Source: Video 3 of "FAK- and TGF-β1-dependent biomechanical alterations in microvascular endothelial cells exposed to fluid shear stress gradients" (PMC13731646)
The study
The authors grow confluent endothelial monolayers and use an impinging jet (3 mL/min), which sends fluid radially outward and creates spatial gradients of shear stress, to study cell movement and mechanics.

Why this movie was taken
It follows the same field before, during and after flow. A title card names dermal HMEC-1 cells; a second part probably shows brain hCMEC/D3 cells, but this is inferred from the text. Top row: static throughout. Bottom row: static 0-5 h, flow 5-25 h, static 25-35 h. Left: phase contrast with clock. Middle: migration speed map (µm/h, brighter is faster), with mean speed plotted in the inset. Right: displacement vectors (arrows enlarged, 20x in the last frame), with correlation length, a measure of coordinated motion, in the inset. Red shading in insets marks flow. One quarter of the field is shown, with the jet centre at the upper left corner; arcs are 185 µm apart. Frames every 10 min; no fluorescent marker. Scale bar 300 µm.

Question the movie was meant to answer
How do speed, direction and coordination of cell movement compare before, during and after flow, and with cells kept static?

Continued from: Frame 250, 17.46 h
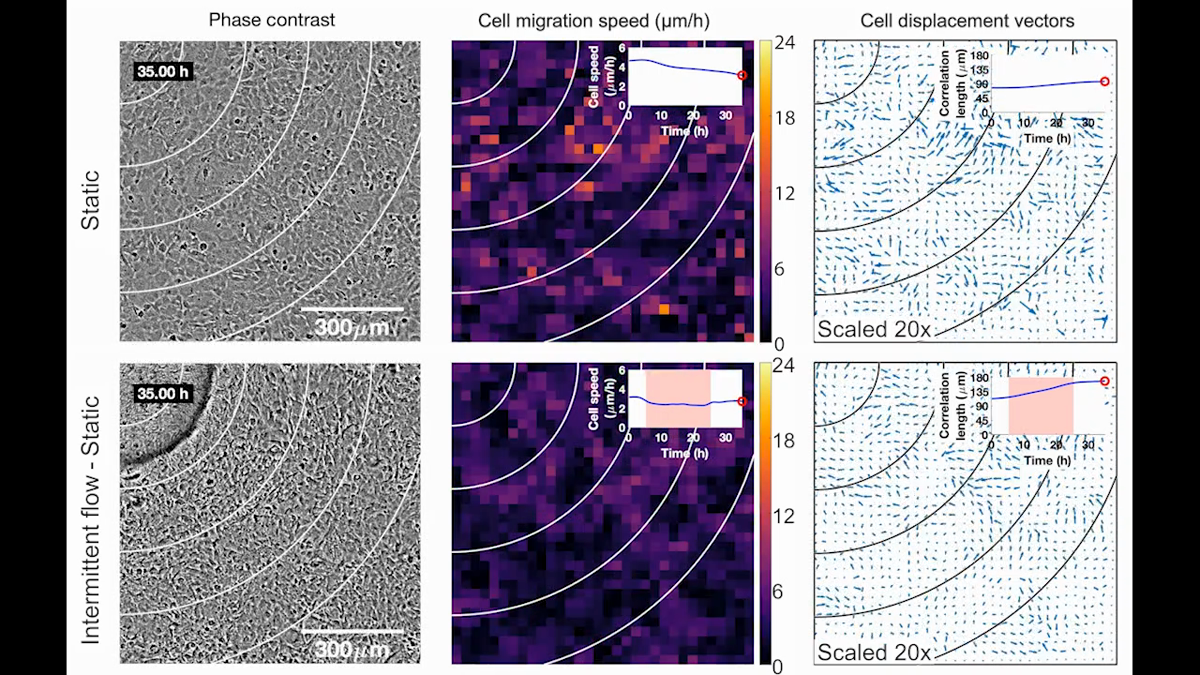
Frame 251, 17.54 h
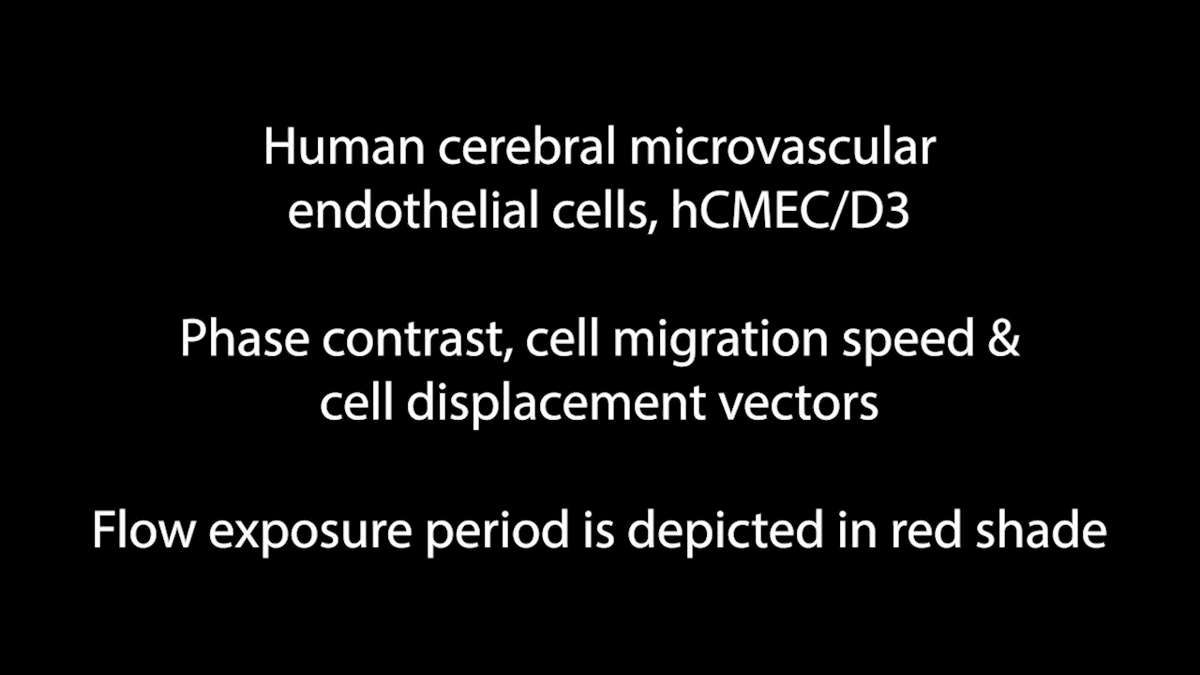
The system now switches to human brain microvascular endothelial cells, the hCMEC/D3 line, which the card confirms as the second part. No cells are visible yet, so their starting state is unknown and the HMEC-1 conclusions stand unchanged.

In the brain, these cells form the blood-brain barrier, with tight junctions (claudin-5, occludin, ZO-1) layered on VE-cadherin adhesion, although cultured hCMEC/D3 keep only part of that tightness (PMC3623852). Reports of their shear response differ: stem-cell-derived brain endothelium neither elongates nor aligns and moves less under flow (PMC5543552), whereas hCMEC/D3 under uniform shear elongate and align perpendicular to it over days (PMC9164338).

The comparison tests whether the dermal pattern, abrupt slowing under flow with partial recovery afterwards and a correlation length that stays raised, is shared by microvascular endothelium or specific to HMEC-1. A repeat from better-matched baselines would strengthen the case for flow over crowding. Net motion outward with the flow or inward against it, or cells turning across the radial direction, would show that they also read its direction.

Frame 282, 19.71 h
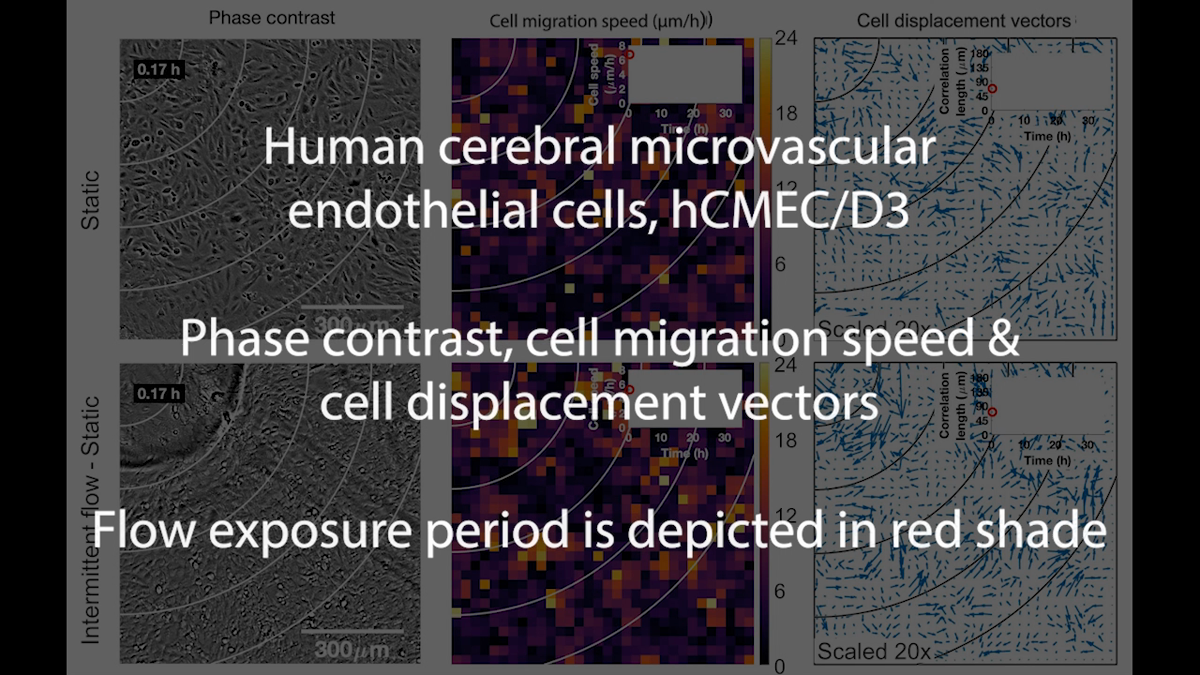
The hCMEC/D3 brain cells start, before any flow (clock 0.17 h), as more restless and less coordinated sheets than the dermal ones. Mean speed is roughly 7 µm/h in the static control and 5.3 in the sheet awaiting flow, and correlation length is near 70 µm in both. Many control cells look spindle-shaped, as hCMEC/D3 often do in culture, and their small fast groups lie among slow neighbours, with arrows pointing many ways. Weaker or less mature junctions could let each cell follow its own polarity, but lower density would do the same.

The coordination baselines match better than in HMEC-1, making any later divergence easier to credit to flow. Speeds again differ, and the sheet awaiting flow again looks more finely packed, though the nozzle may alter its contrast. Here, some cells near the future jet centre are among the faster ones, so slowing there would be detectable. One dimmed 10 min step cannot show persistence.

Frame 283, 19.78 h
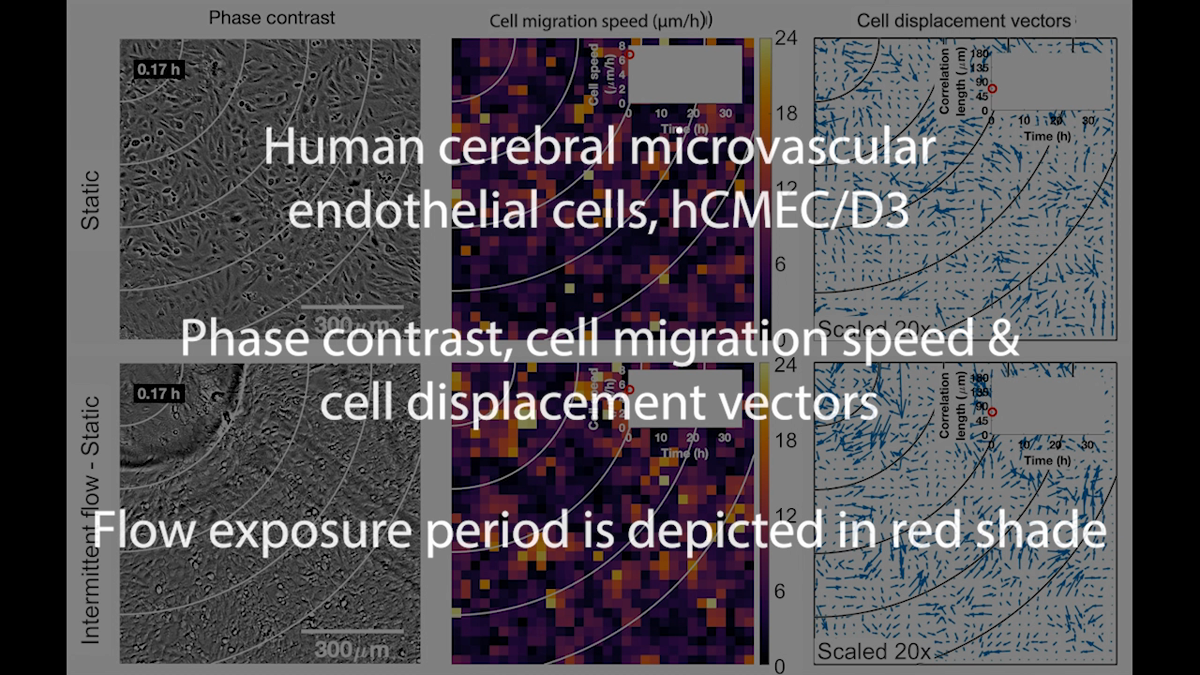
The hCMEC/D3 sheets have not advanced: both clocks still read 0.17 h, and the speed patches, arrows and inset points are unchanged. This is the same 10 min static step, so it shows nothing yet about persistence or flow.

At mean speeds of about 5-7 µm/h, these brain cells shift roughly 0.9-1.2 µm per step, against 0.5-0.8 µm for the dermal cells. That is still a small fraction of a cell length, so ruffling and shape change probably contribute alongside true crawling.

I should temper one earlier point: the fast group near the future jet centre lies within or close to the nozzle outline, where tracking may be unreliable. Its neighbouring arrows run partly in parallel, which would fit a small cluster of cells moving together, but slowing there under flow would count as a cell response only if the fast motion persists through the baseline.

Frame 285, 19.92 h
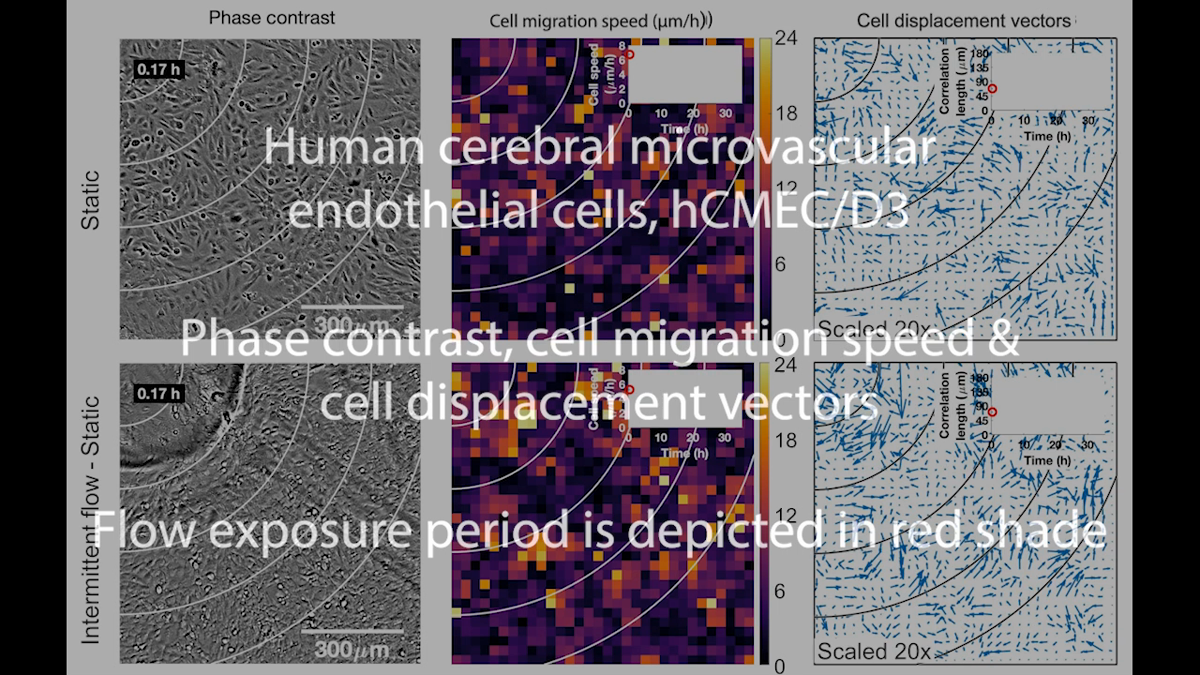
The hCMEC/D3 sheets remain at the same first static step: both clocks still read 0.17 h, and the speed patches, arrows and inset points are unchanged, so the cells add nothing yet about persistence or flow.

The clearer view does qualify the baseline gap. Brain cells awaiting flow are not uniformly quieter: fast groups at roughly 12-20 µm/h occur in the middle rings as well as near the nozzle, and look at least as common as in the static control, although the plotted mean is lower (about 5.3 against 7 µm/h). The inset may average over more than the quarter field shown, or be smoothed, so the difference in intrinsic motility is less certain than I implied. Active groups well outside the nozzle outline also give a safer place to look for slowing, since these cells clearly still have room to move and their tracking should be more reliable.

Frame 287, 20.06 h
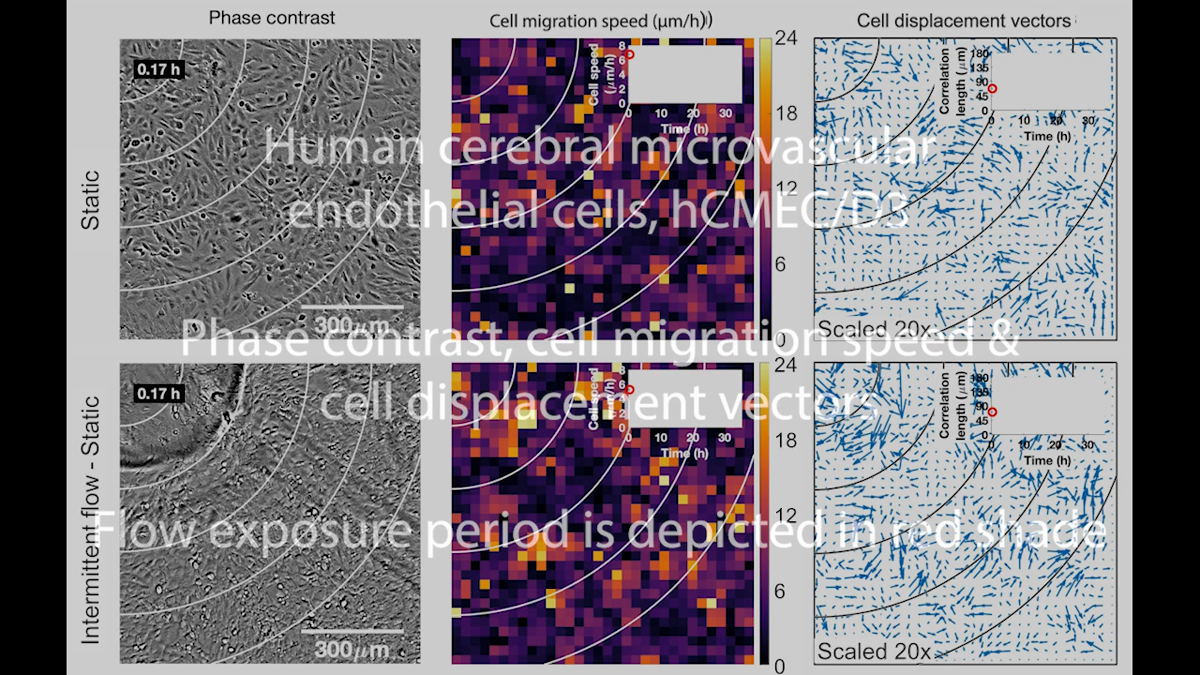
The hCMEC/D3 sheets show no new behaviour: both clocks still read 0.17 h and the speed patches, arrows and inset points are unchanged as the title fades, so this remains the first static step and flow has not begun.

The clearer view suggests that the fast motion may have more than one source. Some of the fastest spots, near 20 µm/h or above, stand alone among slow neighbours, whereas others form patches several grid squares wide. Patches with roughly parallel arrows, as in the middle rings of the sheet awaiting flow, fit small groups of cells pulling one another through junctions. The isolated spots could be single cells ruffling or rounding, loosely attached cells, or tracking error; compact, rounded bodies are scattered through both sheets, but one step cannot show whether they are dividing, dying or merely resting on top. If flow slows these cells as it did the dermal ones, the multi-cell patches will be the more trustworthy evidence.

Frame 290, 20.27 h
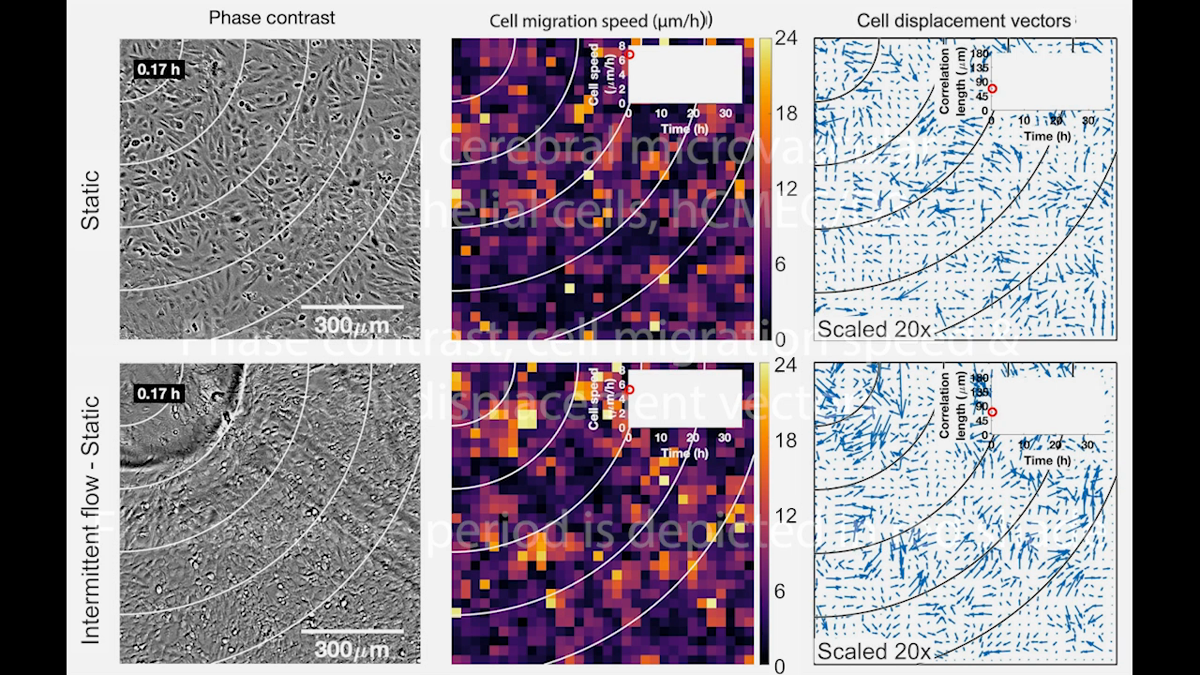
The hCMEC/D3 sheets have not advanced: both clocks still read 0.17 h and the speed patches, arrows and inset points are unchanged, so flow has not begun and persistence remains untested.

The clearer phase contrast puts the coordination baseline in cellular terms. Many spindle-shaped cells in the static control look roughly 50 µm long, so a correlation length near 70 µm means that motion is shared over little more than one cell length, essentially between immediate neighbours. Some of these cells already lie side by side in small parallel groups, especially toward the outer rings, without any flow. Elongated cells in other dense cultures line up this way simply by packing against one another, so local alignment alone will not be evidence of shear sensing later. A response to the jet would be better supported by a change in orientation relative to the radial flow direction that the control lacks.

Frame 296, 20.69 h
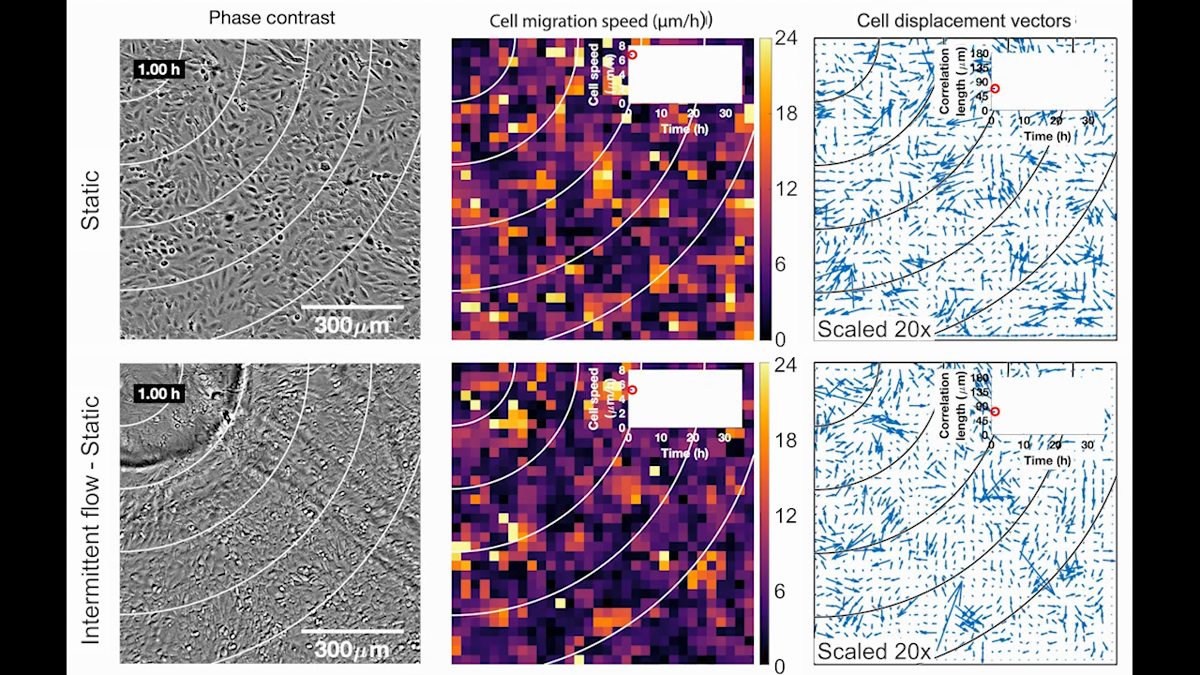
The hCMEC/D3 sheets have finally advanced through baseline, from 0.17 to 1.00 h, and without flow the brain cells move in brief local bursts rather than sustained directed migration. Mean speeds hold near 7 µm/h (control) and 5.3 (sheet awaiting flow), with correlation lengths still near 70 µm, while most fast patches fade and reappear elsewhere within one or two 10 min steps, and arrows change heading with them. At these means a cell's total path over the interval is only about 4-6 µm, so the turnover is too quick for cells exchanging places. It better fits cycles of protrusion, adhesion and contraction, plus tracking noise.

The fast group near the jet centre is an exception: it recurs in several steps, though unevenly. It lies inside the nozzle outline, so cell motility and poor tracking remain inseparable. A few isolated, very long arrows in the outer rings now imply tens of µm/h, more likely loose rounded cells or mismatches than crawling.

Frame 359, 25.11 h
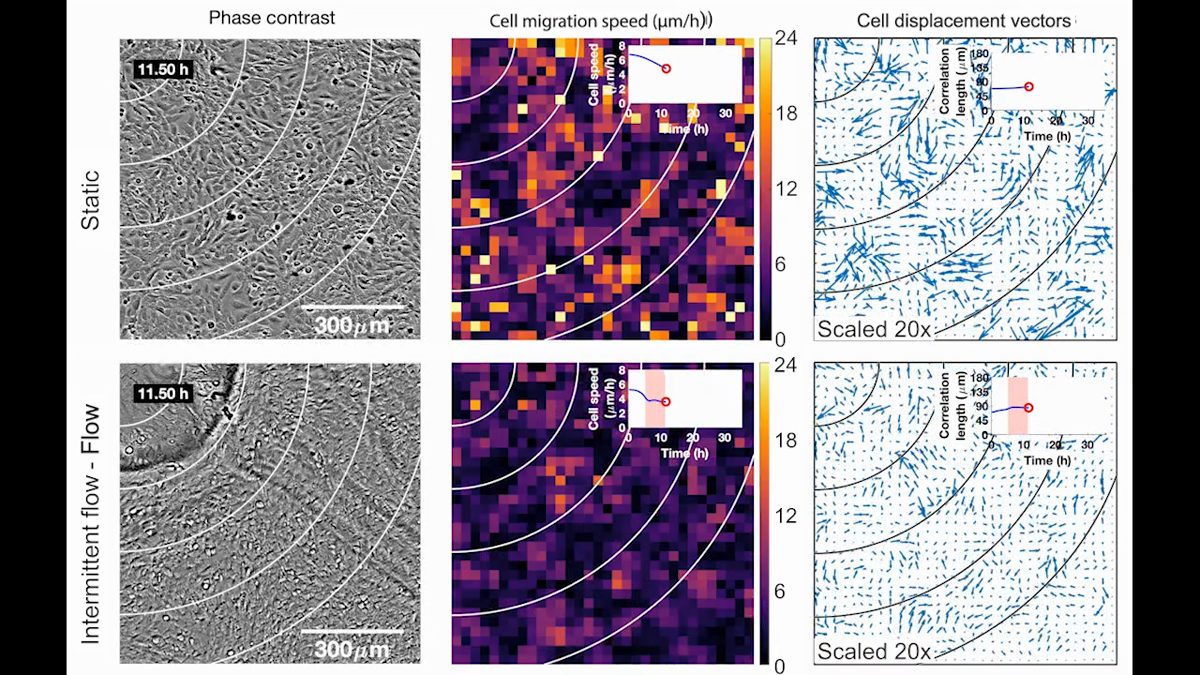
Flow quickly quiets the hCMEC/D3 cells: within 30-40 min of its start the speed maps fall from about 5.7 to 4.2 µm/h, and by clock 6.17 h most fast groups are gone at every radius. Each ring loses 24-37%, including the one under the jet, while the control changes by under 5% at every radius. Only a mild decline, about a tenth, precedes flow; the plotted mean, falling from 5.2 to 3.7, looks more gradual because it is smoothed. It is near 3.55 by 11.50 h, with only modest patches returning.

The control first speeds up in the maps, from about 7 to nearly 9 µm/h through baseline, holds there past flow onset and declines only after about 8 h, reaching 4.9 in its plotted mean, as maturation or crowding would predict. The timing therefore points to flow. Shear may be restraining protrusions through Rho-family signalling, which in other endothelia acts within minutes. Loss of loose cells could remove some fast spots, though many rounded bodies remain.

Correlation length rises only from about 70 to 85 µm, against 77 in the control, and no outward stream or reorientation appears. The brain cells thus share the dermal slowing, with a modest coordination gain so far.

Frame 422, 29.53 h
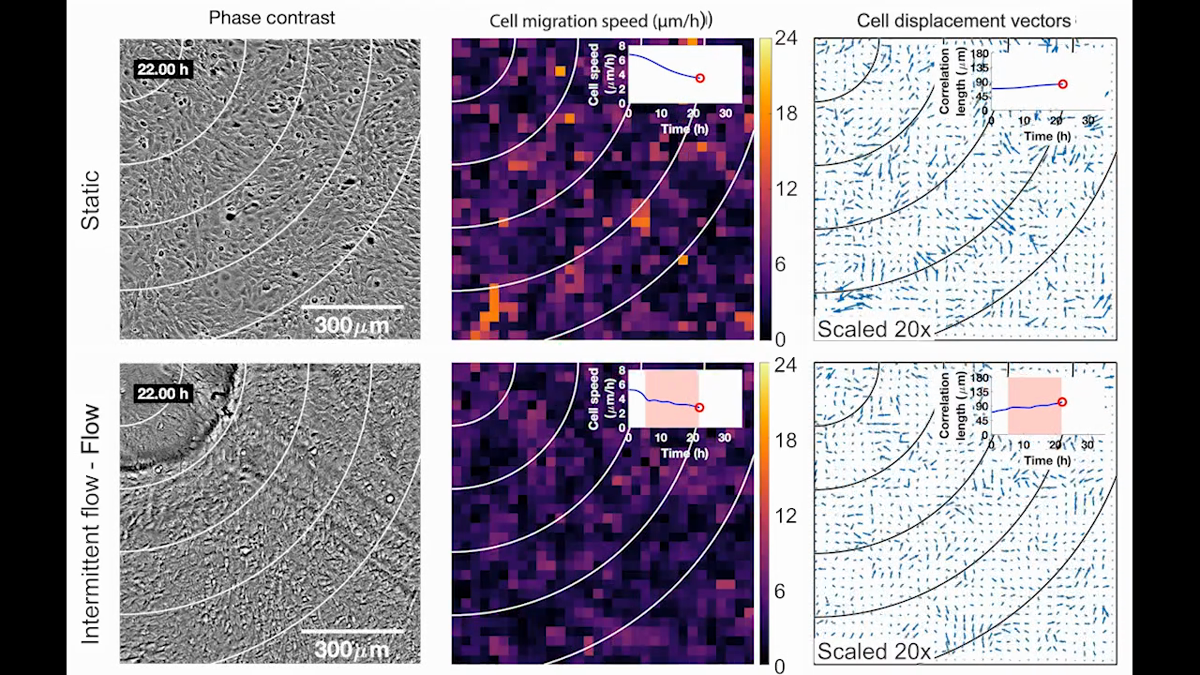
With 17 h of flow behind them (clock 22.00 h), the hCMEC/D3 cells keep slowing gently while beginning to show a weak sense of flow direction. Mean speed drifts from about 3.6 to 2.7 µm/h and correlation length rises from about 85 to 105 µm. Cell texture turns slightly across the radial direction, in nearly every sector by 15-20 h, with no consistent turn in the control; hCMEC/D3 also align perpendicular to uniform shear (PMC9164338). The field creeps inward, against the flow, by about 0.5 µm/h while the control makes almost no net advance. That is small beside the cells' own speed and uneven around the jet, so a slow shift of the preparation could produce it.

The static sheet now slows more, from about 4.9 to 3.6 µm/h, as fast patches thin out at every radius, especially after about 15 h. Since both sheets have lost roughly half their starting speed, maturation or crowding probably explains most of the late slowing, leaving the abrupt drop near onset as the main flow signature. Control correlation reaches only about 87 µm, so coordination now separates the sheets better. Junctional or cytoskeletal remodelling could underlie that, though part of the rise is motion shared by the whole field.

